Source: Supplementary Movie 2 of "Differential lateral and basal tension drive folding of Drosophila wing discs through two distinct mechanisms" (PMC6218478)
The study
The authors culture wing imaginal discs from Drosophila larvae, film two neighbouring folds of the prospective hinge, hinge-hinge (H/H) and hinge-pouch (H/P), and ask which mechanical forces form them.

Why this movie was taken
It is part of the basic description of cell shape during folding. All cells express Indy-GFP (grey, cell membranes); heat-shock-induced clones express RFP so single cells can be followed. The caption calls RFP red, but it appears turquoise here. Left: H/H region; right: H/P region. Above: top views; below: cross-sections, taken along the white lines, with the apical side of the columnar cells up (figure convention). Arrows mark the H/H (green) and H/P (magenta) positions. Confocal stacks; similar images in the paper were denoised by machine learning. The clock runs from -162 to 228 min relative to AAI, the authors' zero point for fold onset, about 3 min per frame. Scale bars 10 µm.

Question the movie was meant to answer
How, if at all, do the shapes of individual marked cells and the apical and basal tissue outlines change over time in each region?

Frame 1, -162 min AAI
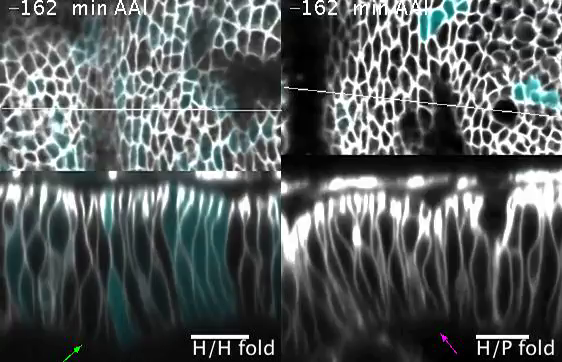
The wing disc's columnar epithelium is a single layer of tall, thin cells, each spanning from apical to basal surface. They are joined near the top by adherens junctions and anchored below, as known from other work, to a basement membrane through integrins. Actomyosin tension on the apical, lateral and basal faces, together with matrix stiffness and cell volume, sets each cell's shape. A fold could therefore start from apical constriction, lateral shortening or basal relaxation and widening, and following marked cells can help tell these apart.

At 162 min before the authors' fold onset, both regions are still essentially unfolded. Indy-GFP outlines slender cells whose swollen parts sit at staggered depths, as expected of a pseudostratified layer with nuclei at different heights. In H/H, an RFP-marked cell near the prospective fold is slim apically (about 1.3 µm) and already about twice as wide low down, so a broad lower half is its starting shape, not yet a sign of folding. The fold line is a dim band dipping only 1-2 µm. About 26 µm from it, a wider pit 2-3 µm deep already dents the layer. In the authors' whole-disc movie the H/H and H/P folds lie about 28 µm apart, so this pit is probably the prospective H/P site of the same disc, if the pouch lies on that side. In the H/P panel the surface is uneven, with a shallow depression near the fold position and a large rounded apical profile farther along, probably a mitotic cell. The thin bright layer above is probably the peripodial epithelium.

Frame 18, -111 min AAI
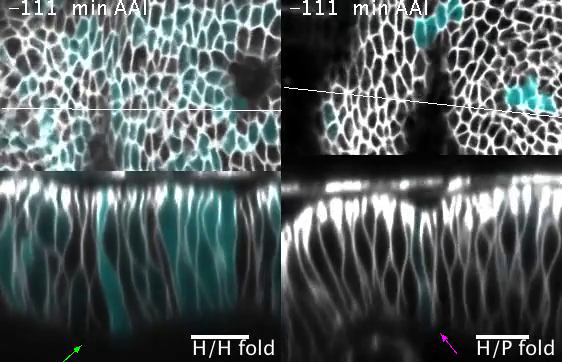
Neither region has begun to fold steadily; cells are dividing and rearranging within a tall layer. In H/H, a cell away from the fold line rounds up at the apical surface by -153 min, splits into two round daughters by -138, and both have merged back into the mosaic by -129. This is mitotic rounding, probably driven by cortical actomyosin and internal pressure, and it leaves no lasting indentation. The large round H/P profile noted earlier is gone by -153 as neighbours close the gap, which fits a cell finishing division.

The H/P dent nearly flattens around -144, then returns by about -135 as a broad trough some 3 µm deep that is still there at -111, elongated in the top view. Such transient dips probably reflect local force fluctuations, although this one may persist. A slender RFP cell becomes visible beneath it, perhaps by entering the section.

At the H/H fold line the apical surface stays nearly level, and the pit at the probable H/P site of that disc shallows to about 1.4 µm by -111. The marked cell now reads as one continuous column, still full height, its base no wider than at the start. Stronger RFP probably reflects continuing accumulation of the protein.

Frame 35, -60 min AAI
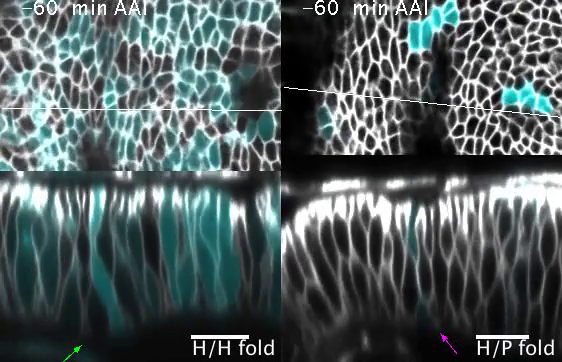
Both regions are still holding their height and fluctuating, with no sustained folding. In H/P, the apical dent sharpens into a narrow notch around -102 to -93 min, remains through about -78, then becomes shallower by -69 to -60. The earlier suggestion that this dent might persist therefore holds only in part: the trough is still there in the top view, but it is not deepening steadily. Probably small shifts in the balance of apical and lateral tension let these cells sink and recover; movement of nearby nuclei or divisions could do the same.

The RFP-marked cell under the dent becomes easier to follow. By -60 its widest part lies in the upper half and its deeper part is thin, which fits a high nucleus and gives no sign of basal expansion.

In H/H, the marked column still spans the layer beneath a nearly level surface. The pit about 26 µm away nearly disappears around -105, -84 and -66, when the outlined apices of its cells come back to the surface, and has sunk again to about 3 µm at -63 to -60. Cells there are dipping and recovering within minutes, just as the H/P cells do, which supports reading the pit as the H/P site of that disc.

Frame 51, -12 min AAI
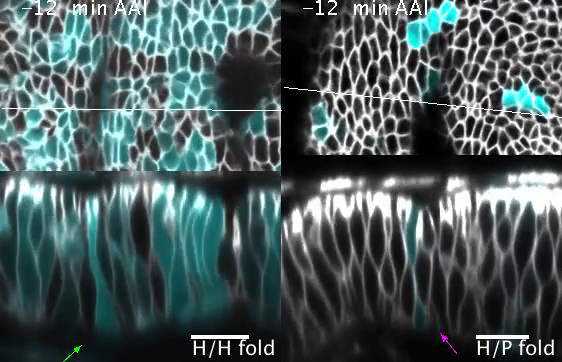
H/H apices begin to sink together in this interval, while H/P goes on fluctuating. Along the prospective H/H fold the dip deepens from about 1 µm before -36 min to about 2.5 µm between -33 and -12, and the dim band in the top view tightens into a narrow groove. The columns keep nearly full height and the basal outline, where it can be made out, is level, so neither tissue-wide shortening nor basal buckling has clearly begun. The marked cell stays slim apically while its base measures about 3.1 µm against 2.6-2.8 earlier. This could be early basal widening, but a nucleus lying deep would look the same.

At the probable H/P site of that disc the pit drops further, shallowing to 2.6 µm at -36 and -21 but reaching 6 µm at -18 and -12 as a deep cleft. Rounded RFP patches glimpsed inside it are probably the apices of marked cells that have sunk out of the viewing plane, although cell loss is not excluded.

In the H/P panel the trough persists, with a sharp notch over the marked cell at -21 that by -12 lies over its neighbours instead and is just as deep. The cell's widest part shifts along its length, fitting nuclear movement or a slight change of section, with no sustained shape trend.

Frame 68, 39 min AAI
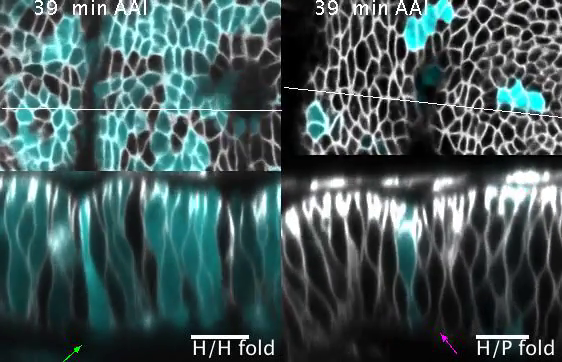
The H/H fold now invaginates steadily, while H/P still dips and recovers. In H/H, the cells along the fold line sink together: the top-view groove becomes a wider, continuous dark band, and by 39 min the section shows a V about 3.3 µm deep with the marked cell's apex at its bottom. That cell keeps an apex of about 1.4 µm, and its base, broad from the start of the movie, now measures about 3.5 µm against 2.8 at first. A constant apex above a slightly wider base is what falling basal tension would give and is not apical constriction, but a deep nucleus could account for so small a change. The basal outline remains level where visible. The cleft at that disc's probable H/P site is still deeper than the H/H fold, about 5 µm, and wavers without growing.

In the H/P panel, the apical surface stays moderately dented until about 21 min, then drops into a sharp V, 5-6 µm deep at 30, with the trough running across the top view, and is back to about 3 µm by 39. This fast, reversible sinking could reflect a transient pull along the lateral sides. The marked cell is then swollen in its upper half and thin basally, perhaps because its nucleus has risen or it is preparing to divide.

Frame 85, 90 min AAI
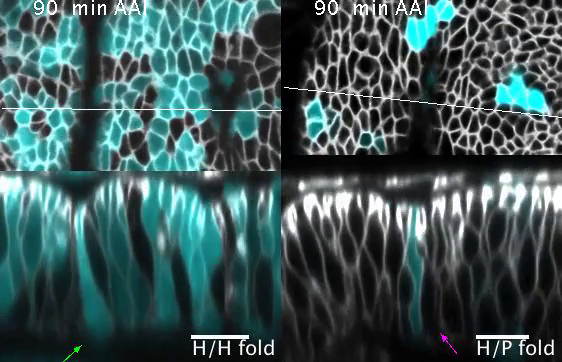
The H/H fold keeps deepening while H/P still sinks and recovers, so the two regions, filmed in separate recordings, progress differently. In H/H, the apical V broadens and reaches about 4.7 µm by 90 min, with flanking cells curving down into it. The marked cell's apex has come down roughly 2.6 µm since the start above a base that stays put, shortening the column by about a tenth. Its base, about 3.2 µm, is no wider than at 39, so deepening continues without clear further basal spreading in this cell. Lower basal tension together with ordinary lateral tension could still draw the apex down, but one cell cannot show it.

In H/P, the trough persists; a narrow notch of about 6 µm at 69 min relaxes to a shallower dent of 2-3 µm by 90. The marked cell's swelling moves from its upper half toward its middle and lower half, leaving a slender column. Its nucleus has probably descended; no division is seen, which weakens my earlier suggestion that it was preparing to divide. A different H/P cell, outside the fold, rounds up from 72, is a large circle at 81-84 and has divided into two round daughters at 87.

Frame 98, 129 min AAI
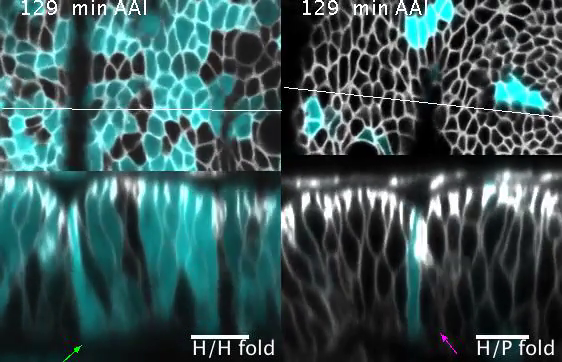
The H/P trough now narrows more than it deepens, while the H/H fold holds. In H/P, the dent tightens from about 108 min into a steep V: it is about 5 µm across, against about 8 µm before fold onset, and reaches 4.4 µm at 114 before easing to 3.5 µm by 129. Earlier dips went as deep or deeper, so there is no sign yet that this one is a new, lasting invagination. Bright membrane of the neighbour beside the marked cell extends far down along it, so apical surfaces are probably being drawn inward. The marked cell's swelling stays near mid-height from about 114 to 126; at 129 the column looks slim and even, a single time point in which the section may have shifted. There is no lasting basal widening. Lateral tension pulling the apex down would fit, but is not reported here.

An unmarked cell beside the H/P trough rounds up at 108, is splitting by 114, appears as two round daughters at 117 and has blended back by 123, leaving no dent.

In H/H, the fold has levelled off at about 5 µm and its sides draw together, with the marked cell still slim above and broad below a level base. The cleft at the probable H/P site partly closes as cells re-emerge in the top view, then opens again: reversible, unlike the H/H fold.

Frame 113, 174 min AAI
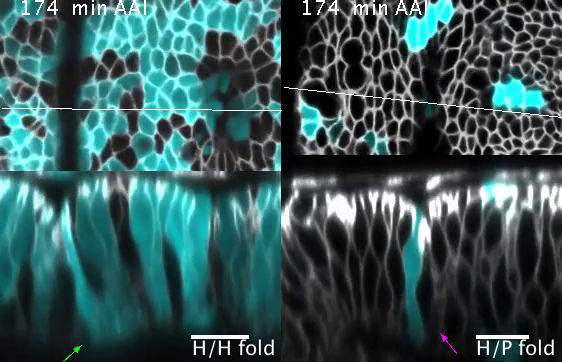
Both folds hold, each with its own cell shape. In H/P, the cells along the trough stay in a narrow V about 3 µm deep through 174 min. It is no deeper than many earlier dips, but it is narrower, about 4.5 µm across, and steadier, with bright membrane still drawn down beside the marked cell. That cell's swelling lies low at 150 and near mid-height by 174, above a thinner base, so the bulge probably follows the nucleus rather than lasting basal expansion. Sustained lateral tension would fit but cannot be read from shape.

In H/H, the fold stays near 5 µm and the marked cell remains slim apically and broad basally, its apex leaning further to one side. Both basal outlines stay level where visible.

The cleft at that disc's probable H/P site gapes to about 5 µm at 150, then shallows to about 2 µm at 168 and sinks again. The RFP patches in it regain outlined apices at 144, so they are mostly living cells that sink and return. A small rounded RFP body in a round hollow beside the cleft from 144 differs: it remains as neighbours stretch toward it, so it could be an apoptotic fragment or a very narrow sunken apex.

Divisions continue: in H/P, two cells round up by 168, one denting its marked neighbours, and the other is two-lobed by 174.

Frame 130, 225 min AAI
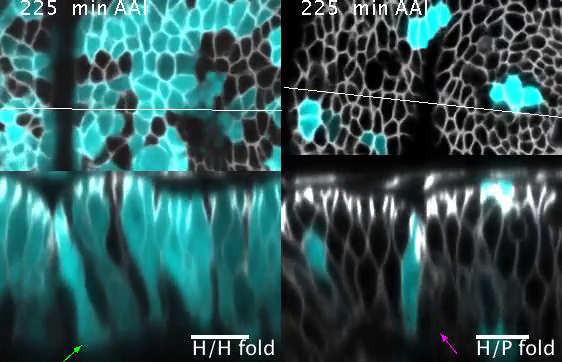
The H/H fold is held, but the H/P trough makes its largest excursion yet. From about 201 min a dark pocket opens beside the marked H/P cell, and at 210-216 its floor lies about 9 µm below the flanking apices. The marked cell's neck is squeezed to a sliver against the bright membrane of its other neighbour, and its shoulder swells. In the top view the trough is then wider by about one cell. By 222-225 the neck has reappeared and the pocket is closing. Probably the unmarked neighbour's apex sank and began to recover, as in earlier dips, which would fit a transient lateral pull; a cell rounding within the fold is possible, but no closed round outline appears. Lasting change is small: the groove is continuous across the top view, the marked apex is about 1 µm lower than around 0 min, and its bulge lies near mid-height without basal spreading.

In H/H, the V stays about 5 µm deep. The marked cell leans with a slim apex and by 225 looks more like a slanted column with its bulge at mid-height; blurred RFP from adjoining cells makes its base hard to judge.

Divisions leave no fold: beside the H/H cleft a marked cell rounds apically at 183 and has reintegrated by about 198, two H/P cells away from the trough form paired daughters at 192 and 207, and the dented H/P clone regains its shape. The cleft partly closes, then sinks again as a broad dip.

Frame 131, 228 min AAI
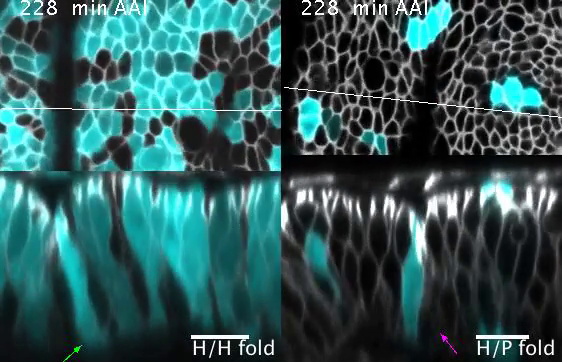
Both folds remain at the end of the movie, and fast local recovery is still going on. At the cleft in the H/H panel, cells on its marked flank, blurred and sunken at 225 min, regain crisp Indy-GFP outlines at 228, and the broad dip shrinks to a narrow gap: apices here return to the surface within 3 min. The pocket beside the marked H/P cell closes in the same step, leaving a trough of about 3 µm, so the H/P site is still fluctuating rather than settled. A large round unmarked profile borders the H/H-panel cleft, and an oval one lies away from the H/P trough; both are probably rounding for mitosis, though division is not seen.

The H/H and H/P marked cells keep their sunken, narrow apices and most of their height above basal outlines that are level where visible. Shape alone cannot reveal tension. The paper attributes H/H folding to matrix reduction and lower basal tension, and H/P folding to F-actin fluctuations raising lateral tension; later work summarises hinge folding as lower basal and higher lateral tension without apical constriction (PMC11961693). The recurrent H/P dips and the unchanged apical width of the H/H cell fit that account; its slight basal widening remains suggestive only.

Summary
The wing disc's columnar epithelium is a single layer of tall cells, joined apically and anchored to a basal matrix. Each cell's shape reflects the balance of tension on its apical, lateral and basal faces. From -162 to about -60 min both regions stayed tall, dividing and rearranging without sustained folding, while H/P cells repeatedly sank and recovered. H/H apices began to sink from about -33 min, formed a V of about 3.3 µm by 39, reached about 5 µm by 93-129, then held. H/P cells never followed such a ramp: their trough was about 3 µm deep from -135 onward, dropped to 5-6 µm at 30 and 69 and to about 9 µm at 210-222, and recovered each time, while it narrowed from about 8 to 4-5 µm and became continuous. Throughout, the epithelium stayed continuous, and cells rounded up and divided without leaving folds. The paper attributes H/H folding to matrix reduction and lower basal tension, and H/P folding to F-actin fluctuations raising lateral tension. The steady H/H and stop-start H/P courses fit this, but tension itself was not measured here, and the panels are separate recordings.

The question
The movie answers this partly. The apical outline clearly changes: H/H goes from nearly level (-162, -60 min) to a persistent V (90, 174, 228), and H/P from a broad, variable dent to a narrow one that still fluctuates (174, 228). The basal outlines stay nearly level where the faint basal signal allows, so the marked cells shorten only modestly, the H/H one by roughly a tenth at 90. The H/H cell is slim apically (about 1.3 µm) from start to finish; its base is broad from the start (about 2.8 µm) and gains perhaps 0.7 µm around fold onset, a small change that a deep nucleus or adjoining RFP could mimic. The H/P cell stays slender, with a moving bulge and no lasting basal widening. One cell per region, in a single section, cannot establish the difference.

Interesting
The H/H cells tilt as they fold. The marked cell's apex shifts sideways about 6.5 µm between -60 and 228 min and its base about 4 µm, and nearby columns slant too. Unequal pulling or growth across the fold could cause this. I am moderately sure of the tilt, unsure of the cause; three-dimensional tracking of apices and bases, with laser cuts on each side, would test it.

The cleft in the H/H panel is probably the H/P site of the same disc. It lies 26-27 µm from the H/H fold, close to the 28 µm between the two folds in the authors' whole-disc movie, and it dips and recovers within minutes. Around 0 min it was deeper than the H/H fold (about 5 against 3 µm), yet it did not keep growing, so early depth does not predict which fold advances. Its identity rests on spacing and behaviour; a pouch marker in a disc filmed across both folds would settle it.

The H/P cell's bulge moves along its length (90, 174, 228 min). It probably follows the nucleus, which might influence when an apex can sink. The movement is fairly clear, the link speculative; a nuclear marker and perturbed nuclear positioning could test it.

